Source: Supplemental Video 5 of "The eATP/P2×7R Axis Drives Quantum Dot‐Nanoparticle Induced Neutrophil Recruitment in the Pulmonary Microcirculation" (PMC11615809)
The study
The authors use intravital microscopy through a thoracic suction window in anaesthetised, ventilated female C57BL/6N mice to ask how intravenously injected quantum dots with different surface coatings behave in lung microvessels and whether they affect neutrophils there.

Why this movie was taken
It is the healthy control recording for neutrophil motility. Neutrophils (bright spots, greyscale) were labelled by intravenous Alexa488 anti-Ly6G antibody; dim autofluorescence outlines alveoli and vessels. Fiji TrackMate generated the tracks: each coloured line is one neutrophil's trajectory. The magenta circles appear to be the spot detections; the thick green circle is not explained. Widefield imaging, 20x objective; image displacement was corrected. The text gives one image every 5 s for 10 min (minutes 55-65), which fits 120 frames, but the printed clock runs 00:55:00 to 00:56:59, about 1 s per frame, so it may be mislabelled. Scale bar 25 µm.

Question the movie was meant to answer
How do individual neutrophils behave and move over time in the lung microvessels of a healthy mouse?

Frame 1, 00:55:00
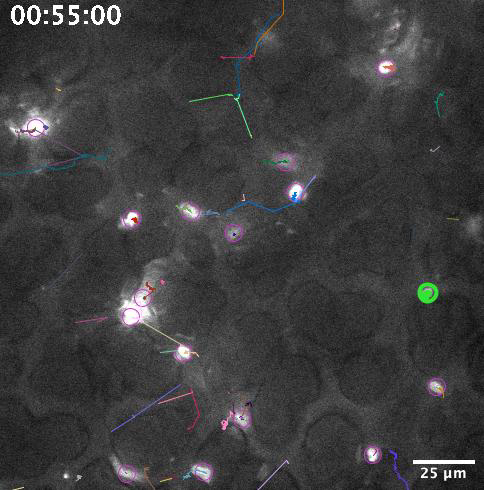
The system is the lung's alveolar microcirculation and the neutrophils held within it. Alveoli appear as dark, rounded air spaces, separated by faintly autofluorescent septa that carry a dense capillary mesh. Many of these capillaries are known to be narrower than a neutrophil, so neutrophils must deform to pass. They therefore transit more slowly than red cells, and even a healthy lung holds a "marginated" pool of them. In other work, such cells pause, hop onward or crawl along the endothelium, which may let them survey the lung for microbes while staying ready for release. This recording asks how that pool behaves without quantum dots, the baseline for judging any nanoparticle effect.

At the start, about fifteen Ly6G-labelled neutrophils are marked, mostly single, compact and roughly 7-8 µm across. Two lie close together in a bright, hazy patch, perhaps sharing a vessel segment. This scatter fits a resting marginated pool rather than widespread clustering, though one frame cannot show which cells are arrested.

The tracks appear to be drawn in full already, so they preview the movie. Short tangles at many cells suggest retention or local crawling, while long, straight-segmented paths, several with no cell on them yet, suggest faster passage. Straight jumps could also be linking errors between different cells.

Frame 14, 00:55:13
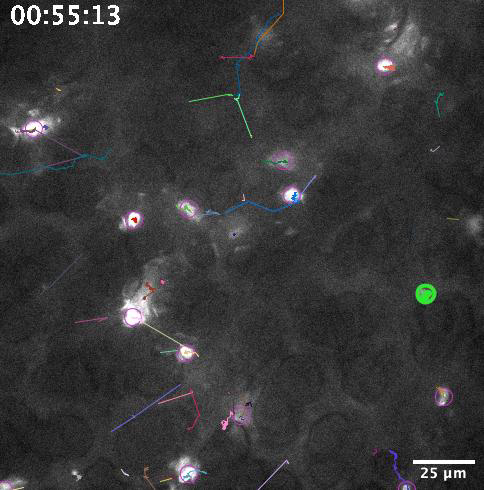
The healthy lung is holding most of its neutrophils in place while a smaller fraction passes through, so retention and transit coexist in neighbouring capillaries. Most bright cells, including those in the central and upper septa, barely leave their starting points, consistent with arrest or trapping in narrow segments.

Two held cells shift, but in steps rather than steadily. The one at the lower edge moves about 6 µm in two short steps, the second as another neutrophil arrives beside it. The one at the lower right holds for a dozen frames, then slides about 5 µm over the last two. At 5 s per frame that slide is about 30 µm/min, so squeezing or a push from flow is likelier than crawling, which others report at about 10 µm/min even in inflamed lung [PMC7683517].

Other cells turn over faster. Two along the lower edge leave their sites, and others appear briefly mid-field and in the left vessel, then vanish, probably carried by blood flow. One lost cell may have hopped to the nearby position at the lower border, but its identity is uncertain.

The second cell I described in the bright patch is now doubtful, because its detection comes and goes within unchanged haze.

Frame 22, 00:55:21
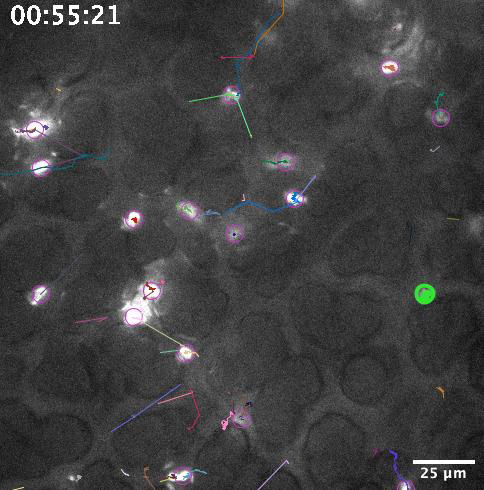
The healthy microcirculation is delivering new neutrophils while its arrested pool stays in place. One cell enters the left-hand vessel from the edge of the field, covers about 12 µm in two frames, then only about 3 µm in the next. That slowing suggests a neutrophil carried by flow into a narrower or more adhesive stretch, though its future is not yet shown.

Passage is uneven elsewhere too. A curved streak near the lower border lasts one frame, along the same segment a stretched neutrophil occupied at the start, so another cell is probably passing by that route. The lower-right cell has left. By contrast, a cell newly lodged in an upper septum stays for two frames.

A neutrophil also stands beside the bright patch for one frame. In the next it is gone, and a compact cell has appeared inside the patch, about 14 µm away, and stays. It was probably carried in and lodged there, though the step itself is not seen. It lies about 5 µm from the doubtful earlier detection, so it does not show that a second cell was there at the start. Alveolar outlines have sharpened, so the faint new cell at the upper right may simply have come into focus.

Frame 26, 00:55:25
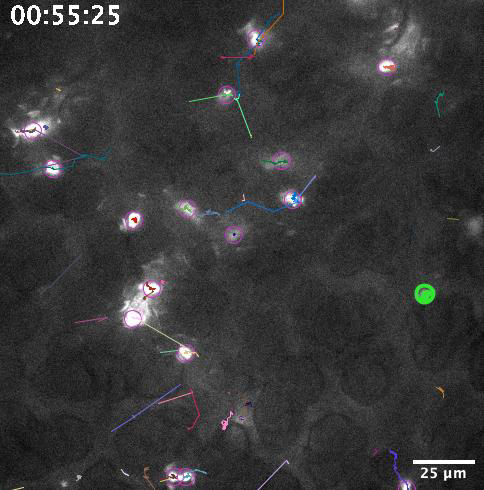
Neutrophils in these capillaries now show the stop-and-go passage expected when blood pressure pushes stiff cells through narrow segments. The cell at the left, level with the bright patch, shifts about 4-5 µm, holds for a frame, then jumps roughly 18-19 µm up its vessel, dims and is gone by the next frame. Even at 5 s per frame, that jump exceeds 200 µm/min, far faster than the roughly 10 µm/min reported for neutrophils crawling in inflamed lung [PMC7683517], so flow probably freed it, perhaps after it deformed or its adhesion failed.

A newcomer at the upper border follows the same pattern. It lingers for two frames, edges forward, then hops about 11 µm along the vessel.

The earlier arrival in the left-hand vessel advances about 4 µm and then nearly stops, supporting the idea that it met a narrow or adhesive stretch.

The central and upper cells remain in place. The faint upper-right cell has disappeared, so brief transit or focus change both remain possible.

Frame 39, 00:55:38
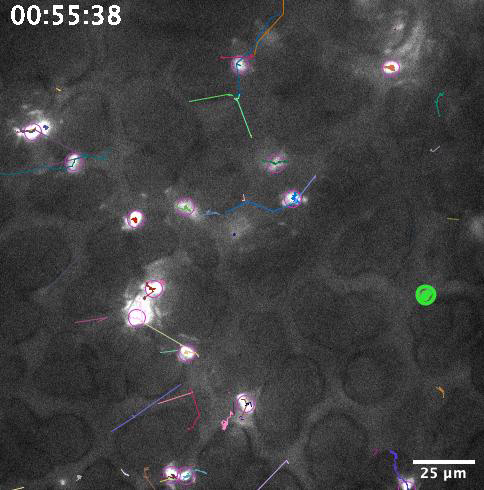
Arrest in this healthy lung looks reversible: neutrophils pause, then move on. The upper-border newcomer waits about twelve frames almost motionless, then hops about 10-11 µm down its vessel in a single frame, a second pause-and-hop. This suggests flow pushes it between successive narrow or adhesive sites, though the movie does not show what releases it.

The left-hand vessel neutrophil behaves differently. It holds still, then advances about 8 µm in smaller, slowing steps while its outline changes shape. At 5 s per frame that averages about 8 µm/min, compatible with crawling, but slow squeezing through the capillary would look similar.

Exchange continues around them. The cell lodged in the upper septum leaves, and in the same frame a neutrophil appears about 15 µm to one side and is gone the next, so flow probably released it. A bright cell lodges in a lower central septum and shifts only about 2 µm. Near the lower border, a stretched cell occupies for four frames the same curved segment that stretched cells used earlier, pointing to a reused route. Most of the central cells stay put; the faint one's detection drops out, but its haze persists, so departure is uncertain.

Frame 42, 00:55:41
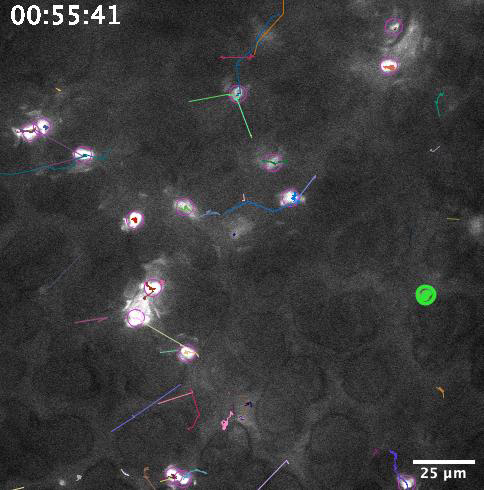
Neutrophils here seem to advance in short, discrete steps. The upper-border newcomer rests for at least another frame, then drops about 11 µm down its vessel in a single frame and stops again. Its last three hops are all about 10-12 µm. Alveolar capillary segments are described elsewhere as only about 3-10 µm long [PMC5234697], so each hop could span one long segment or a couple of short ones. That hints at repeated lodging at narrow points, though adhesive sites could give the same pattern.

The left-hand vessel neutrophil also moves in a step: it barely shifts, then advances about 4-5 µm in one frame while lengthening along the vessel, and halts. This weakens my reading of crawling somewhat and favours squeezing, though neither is ruled out.

The bright cell in the lower central septum fades over two frames, leaving only haze. Alveolar edges stay sharp as it fades, so it probably left or slid deeper rather than simply defocusing. The central arrested pool does not visibly move, so release appears cell by cell.

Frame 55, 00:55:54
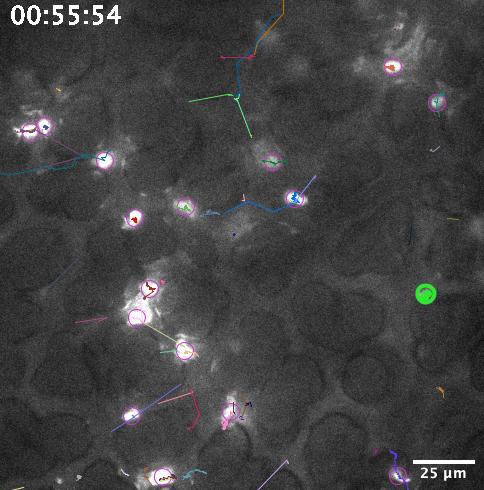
Neutrophil traffic has picked up here, with flow-driven hops and new arrivals while most of the central pool stays arrested. The left-hand vessel neutrophil stays elongated for about thirteen frames, then moves roughly 8 µm in one frame and rounds up. That shape change further favours squeezing through a narrow segment over crawling, with the cell probably recoiling once past it.

A new cell near the lower-left alveoli covers about 23 µm between one frame and the next, if both detections are the same neutrophil; that speed points to blood flow. The upper-border newcomer disappears from its latest stop. Beside the bright patch, a neutrophil shows for a single frame where one passed earlier, so this route is probably reused.

Another neutrophil lodges in the lower central septum, within about a cell diameter of where one recently faded. A dimmer neighbour joins it briefly, suggesting a site that repeatedly traps cells. At the upper right, an arrival shifts about 6 µm and pauses.

A lower-right cell creeps about 6 µm over the interval, the better crawling candidate. Alveolar edges also sharpen, so focus may affect which faint cells appear.

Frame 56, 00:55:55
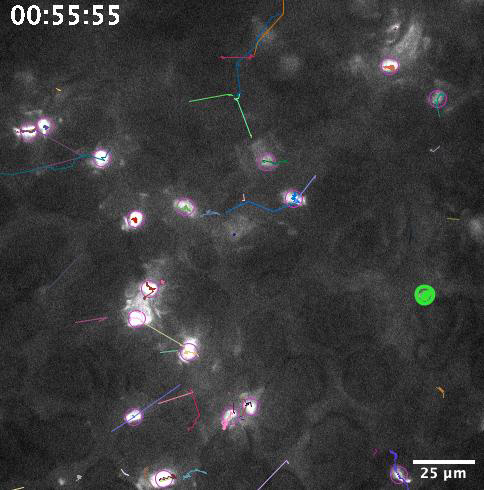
The lower central septum is now holding two neutrophils side by side, which supports its being a site that repeatedly traps cells. A bright, compact second cell stands about 8 µm from the resident one, where there was only faint haze one frame earlier. It may have arrived by flow. Alternatively, the lobe that extended above the resident cell, now gone, was a second neutrophil that slipped about 7 µm into an adjoining segment. Alveolar edges blur in this frame, so a cell already there could also have come into focus.

The neutrophil that had just sped past the lower-left alveoli now barely moves, about 1 µm, so its rapid transit has given way to a stop, at least for this frame.

Several other cells shift about 1-2 µm, including the left-hand vessel neutrophil, which moves slightly back. With the focus changing, residual breathing motion is as likely as crawling. The remaining pool stays arrested.

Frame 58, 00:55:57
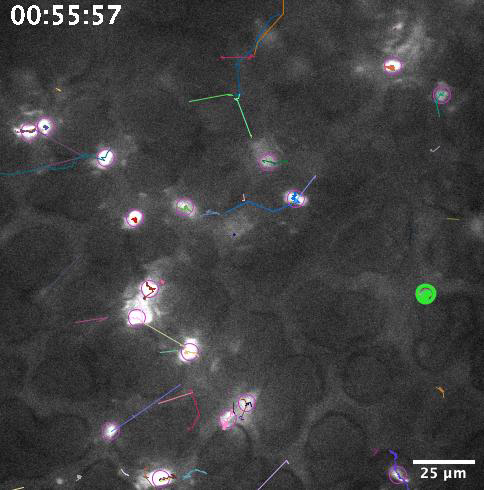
Blood flow has freed the neutrophil near the lower-left alveoli. After its pause it stays put for one more frame, slightly stretched along its direction of travel, then moves about 11 µm onward in a single frame and appears rounder beside a septal junction. Even at 5 s per frame this exceeds 130 µm/min, too fast for crawling. The hop resembles the earlier 10-12 µm steps, so a second cell now fits repeated lodging and release; the shape change probably reflects squeezing and recoil.

A faint neutrophil shows in a septum at the far left for one frame and is gone, probably in rapid transit. The lower central pair persists while alveolar edges sharpen, so the second cell is unlikely to be just a focus effect.

Upper cells shift slightly one way and several lower ones the other, by about 0.5-2.5 µm, suggesting residual tissue distortion rather than crawling. The central pool remains arrested.

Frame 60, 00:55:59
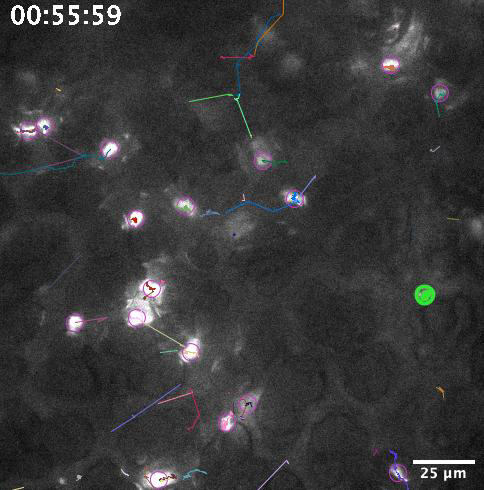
Flow is exchanging the mobile neutrophils while the arrested pool holds. The neutrophil beside the lower-left alveoli leaves within one frame, so its halt at the septal junction was brief and this capillary released it again. One frame later a bright, compact neutrophil appears in a septum left of the bright patch, where nothing was seen one frame before. It probably arrived in the blood. It lies about 45 µm from the departed cell's last position, so a shared identity cannot be shown, and only about 12 µm from where the faint far-left neutrophil flashed by, so it may be using the same route.

The left-hand vessel neutrophil resumes in two steps of about 2-3 µm, lengthening and then becoming more compact. It now turns aside from its earlier line of travel, perhaps entering a branch. Crawling remains possible, but the deformation still suits squeezing.

A faint upper-central cell shifts about 2 µm while nearby cells barely move, so slow local motion is plausible. In the lower central pair, one member dims while its neighbour stays bright; because alveolar edges also soften, departure and a depth change cannot be separated.

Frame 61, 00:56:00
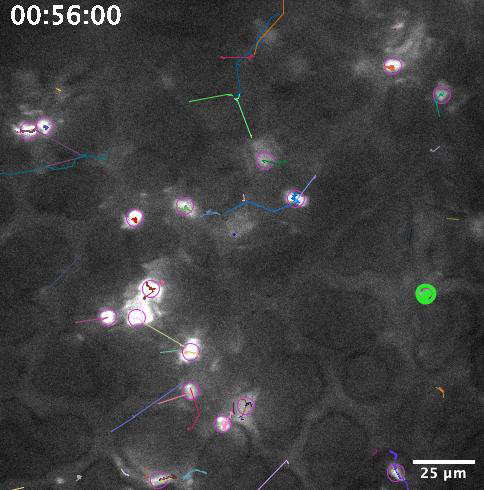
Blood flow has probably cleared the left-hand vessel neutrophil after its long, stepwise passage. It was bright and compact one frame ago and is now gone, while nearby cells stay bright, so a focus change is unlikely. Slow squeezing thus ended in abrupt release, with no sign here that it left the vessel for tissue. Its new route cannot be seen.

The recent arrival left of the bright patch moves about 13 µm toward it in one frame, staying compact. Even at 5 s per frame that is over 150 µm/min, so flow carried it. The step is only a little longer than the earlier 10-12 µm hops, making this a third cell that fits stepwise transit.

Another neutrophil appears above the lower central pair, where single cells have flashed past before, and was probably delivered by blood. At the lower border, a resident cell dims and flattens although alveolar edges sharpen, suggesting a depth change or partial departure. The pair's 1-2 µm shift resembles the surrounding tissue distortion, and the central pool remains arrested.

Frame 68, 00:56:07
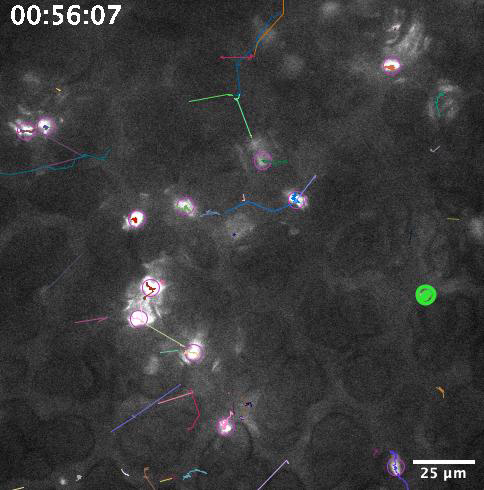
Blood flow is now emptying sites that had looked fairly stable. The lower-border resident is gone one frame later and stays absent, so the dimming I noted was probably the start of departure. The cell left of the bright patch slips back about 4-5 µm, dims and stretches, then vanishes. That reversal suggests it lodged poorly, or that local flow briefly reversed.

The neutrophil above the lower central pair waits through three more frames and leaves; a dim body appears about 15 µm to one side in the next frame, then disappears, another lodge-and-hop if both are one cell. A new cell emerges beside the resident just below the bright patch, moves several micrometres away, then slows, stretches and fades, probably entering a curved or deeper capillary. The right-hand septa show single-frame spots at successive sites, consistent with rapid transit, though their identities cannot be linked.

The upper-right cell disappears for two frames before a diffuse ring shows around its site, so it probably left and an out-of-focus neutrophil followed, though a depth change of one cell is possible. The lower-right cell creeps another 2 µm while its surroundings barely shift, strengthening the crawling case. The central pool remains arrested.

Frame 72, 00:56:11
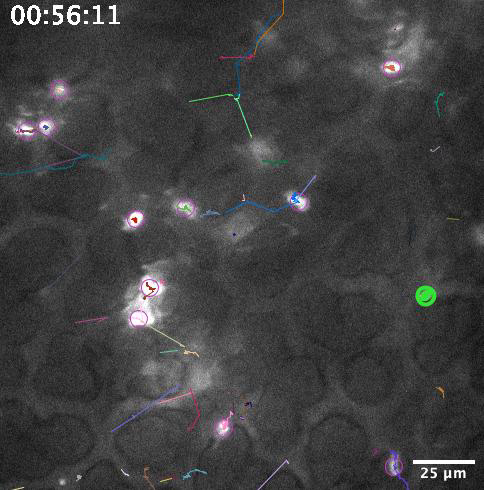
Blood flow, or slow squeezing ending in release, has probably emptied another holding site. The neutrophil just below the bright patch shifts about 2 µm over two frames, dims, then vanishes. A diffuse glow wider than a cell appears about 9 µm further on. Nearby bright neutrophils persist and alveolar edges sharpen, so the cell probably slid into a deeper segment, although a local depth change could look similar.

At the upper right, the diffuse ring gives way to a compact spot about 5 µm away for one frame, then nothing. The ring was therefore probably a neutrophil out of focus that crossed the focal plane and left, though a second passing cell is possible.

A new neutrophil lodges about 16 µm from the upper-left pair, absent one frame earlier and so probably delivered by blood. The faint upper-central cell loses its compact core but leaves haze, so its departure is uncertain.

The lower-right cell barely moves, so any crawling is intermittent. The other arrested cells hold.

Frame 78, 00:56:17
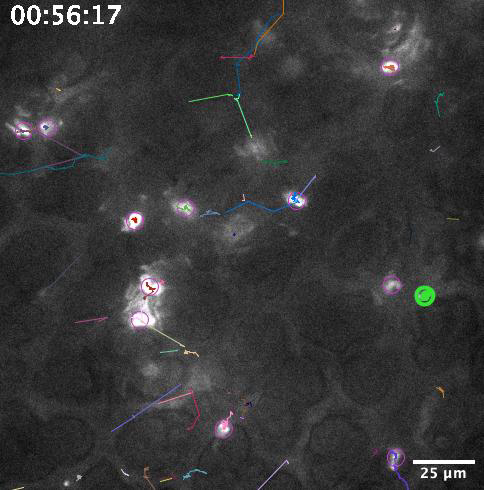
Blood flow continues to swap transient neutrophils while the arrested central pool holds. The recent arrival near the upper-left pair stays almost still for three more frames, then fades over the next two, leaving only streaky haze while the pair remains visible. It was probably lodged briefly and then released or slid deeper, not stably adhered.

In the right-hand septa, a compact neutrophil with a dim extension on one side appears where nothing was visible one frame earlier, so it was probably delivered by blood. The extension could be deformation, or part of the cell lying deeper.

The diffuse glow beyond the emptied site below the bright patch has also faded, and stays faint as alveolar edges sharpen again. This fits a neutrophil passing onward or deeper, though out-of-focus light remains possible.

The lower-right cell stretches, then shifts about 3-4 µm while its surroundings barely move. This supports intermittent crawling, but slow squeezing could produce the same stretch-and-advance.

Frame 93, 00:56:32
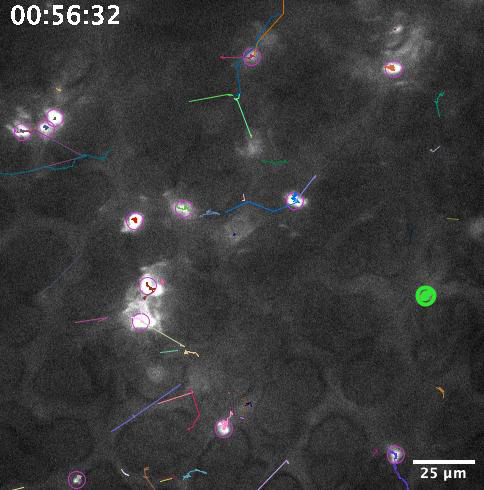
Neutrophils in this healthy lung keep reusing the same routes and holding sites, so local capillary geometry or adhesiveness probably shapes traffic more than cell-by-cell differences. A neutrophil enters at the upper border and hops about 16 µm in one frame to the spot where the earlier newcomer waited. It slips about 5 µm further and blurs, and a compact cell then stands about 22 µm from the entry point, on the earlier newcomer's path. These are probably one cell repeating that passage.

In the lower central septum, a bright second neutrophil lodges about 10 µm from the resident, moves about 4 µm toward it, stays four frames, then leaves while the resident holds. This repeats the earlier pairing and strengthens the case for a recurrent trap.

A bright third cell joins the upper-left pair, touching one member. Chance trapping can explain this; one contact does not show recruitment.

Flow clears others: the right-hand septal cell is gone a frame later, and at the lower border a neutrophil arrives by a step of about 16 µm, holds as a blurred body for four frames and vanishes. The lower-right cell rounds up and advances only 1-2 µm, leaving crawling and squeezing both open. The central pool remains arrested.

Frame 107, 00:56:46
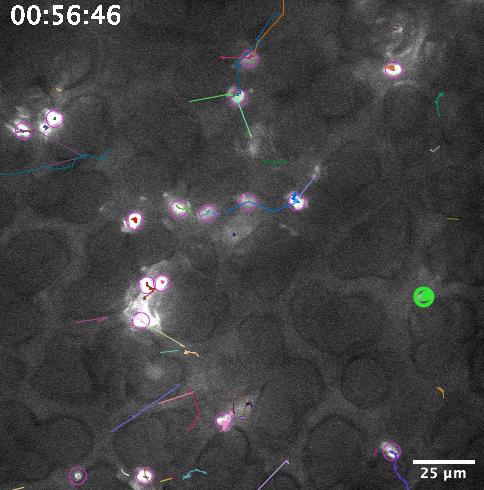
Blood flow is refilling the central septum along one route while the arrested pool holds. A dim neutrophil appears beside the right-hand septal resident, and in the next frame a similar one lies about 26 µm along the septum, where it stays. Three frames after the first appeared, a second emerges at the same entry point and moves about 11 µm along the same line in one frame, stopping about 17 µm short of the first. Both probably came down one capillary, though their blur suggests a deeper level.

Above the right-hand septal resident, a fainter neutrophil appears about 12 µm away, stretches toward it, then retreats to a small spot. This suits a deformable cell shifting under fluctuating flow. Because the two travellers emerge on the resident's other side, successive cells passing this point could look similar.

A compact neutrophil now occupies the earlier upper-border newcomer's stop, while the cell upstream stays put. Two different neutrophils using this site strengthens the recurrent-trap reading.

Another lodges at the lower border and stays, and the upper-left trio holds without growing. In the bright patch, a lobe on the upper resident's flank vanishes as a compact cell appears about 4-5 µm away beside that resident, so this cell was probably already there and shifted. The lower-right cell moves about 2 µm, barely beyond tissue distortion.

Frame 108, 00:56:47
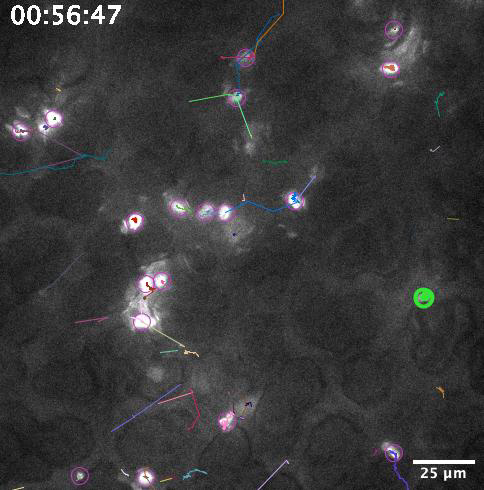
Blood flow has probably pushed the second of the two dim central-septal neutrophils another step along the septum, until it stopped behind its neighbour. It moves about 10 µm in one frame, about 120 µm/min even at 5 s per frame, so crawling is unlikely. It now sits about 8 µm from the other cell, close to contact, with both compact and brighter. The step resembles earlier 10-12 µm hops, and a lodged neutrophil or narrow point ahead may have halted it. Such queuing needs no recruitment signal.

Both cells sharpen while alveolar edges soften, so a focal shift explains some of the brightening, but not the hop. It supports their lying at a different depth from the alveolar outlines, within the vessel they appear to share.

The upper-right spot also becomes distinct where a smudge already existed, so focus may have revealed it. Upper cells shift one way and lower cells the other by about 1 µm, again tissue distortion; the arrested pool holds.

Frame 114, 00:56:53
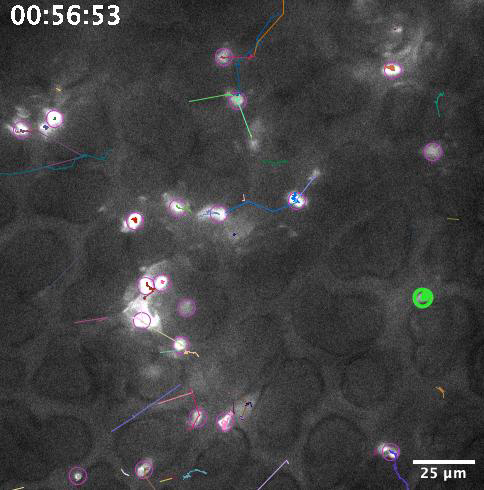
Blood flow is bringing several neutrophils into the septa below the bright patch while the long-term residents hold. One appears where an earlier neutrophil had waited above the lower central resident; a frame later a neutrophil sits about 11 µm further along and then stops, another likely hop. In that same frame, a compact cell lodges about 5 µm from the site emptied earlier just below the patch, again suggesting a recurrent trap. Which newcomer came from the first position is uncertain. A dimmer, blurred cell then appears beside the patch, at the spot where two others each flashed past for a single frame, so this too looks like a reused route.

The upstream upper-border neutrophil jumps about 11 µm sideways within one frame and stays there. The stop downstream remains occupied, so resistance there may have diverted it into a side branch.

The queued central-septal pair becomes one elongated bright body with a dim tail. They may have pressed together, or one left and the other stretched. A dim neutrophil on the upper right persists for five frames, indicating brief retention. The lower-right cell shifts only about 1 µm.

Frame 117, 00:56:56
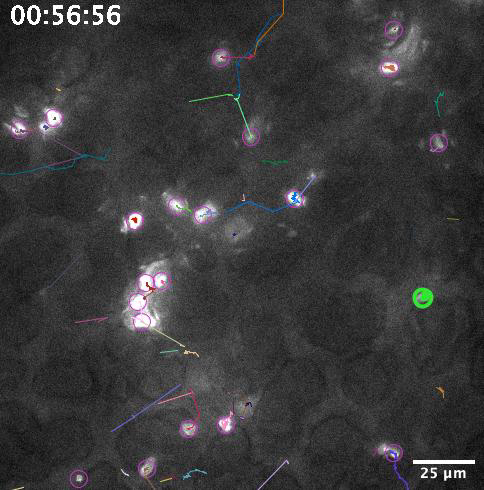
Blood flow has probably emptied three transient holding sites, again cell by cell, while the long-term residents stay. The blurred neighbour beside the bright patch leaves within one frame. The neutrophil just below the patch dims and stretches, then is gone a frame later, so that recurrent trap held it only briefly. In that same frame a new bright body appears inside the patch, between its upper and lower residents, and persists while neighbouring haze is unchanged. One of the departing cells, both roughly 20 µm away, may have been carried in, so the patch has probably gained a neutrophil; trapping would suffice, and recruitment is not shown.

The upper-border vessel's downstream stop empties in the last frame. A track links that cell to a spot about 16 µm further on, but a faint body was already there, so the link may join two cells. The diverted upstream neutrophil stays in its side branch.

The lower central newcomer slips about 4-5 µm in one frame, rounds up and nearly stops, fitting squeezing and recoil. The elongated central-septal body becomes compact at its leading end, nearest the left septal resident, while its trailing part dims, so the rear cell may have slipped deeper or one stretched cell shortened.

The dim right-hand neutrophil shifts about 4 µm and turns ragged, consistent with deformation.

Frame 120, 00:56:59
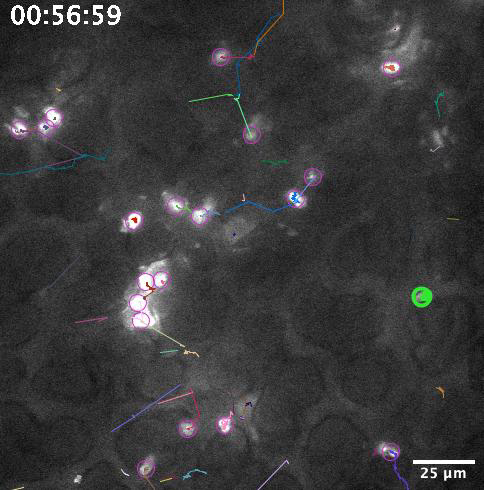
The microcirculation ends the recording in a quiet spell: no neutrophil clearly hops, and the long-term residents hold. Detections drop out and return at the faint spot beside the right-hand septal resident, at the upper-right cells and at the lower border, but a body stays visible at each, so these are not arrivals or departures. The upper-border vessel's downstream stop remains empty, and the new bright body in the patch stays put.

Only the central-septal neutrophil changes noticeably. Its compact body shifts about 1-2 µm and separates from a dim lobe, leaving recoil of one cell or a second, deeper cell both possible. The lower-right cell shifts about 1 µm, as do its lower neighbours, so tissue distortion suffices.

Overall, this healthy lung retains a stable set of neutrophils while others lodge, deform and hop through shared routes, mostly as blood flow would carry them. Crawling remains possible for a few cells, but the uncertain frame interval prevents firm speeds. The upper-left group and the bright patch each gained cells one at a time, without the rapid clustering that would point to recruitment.

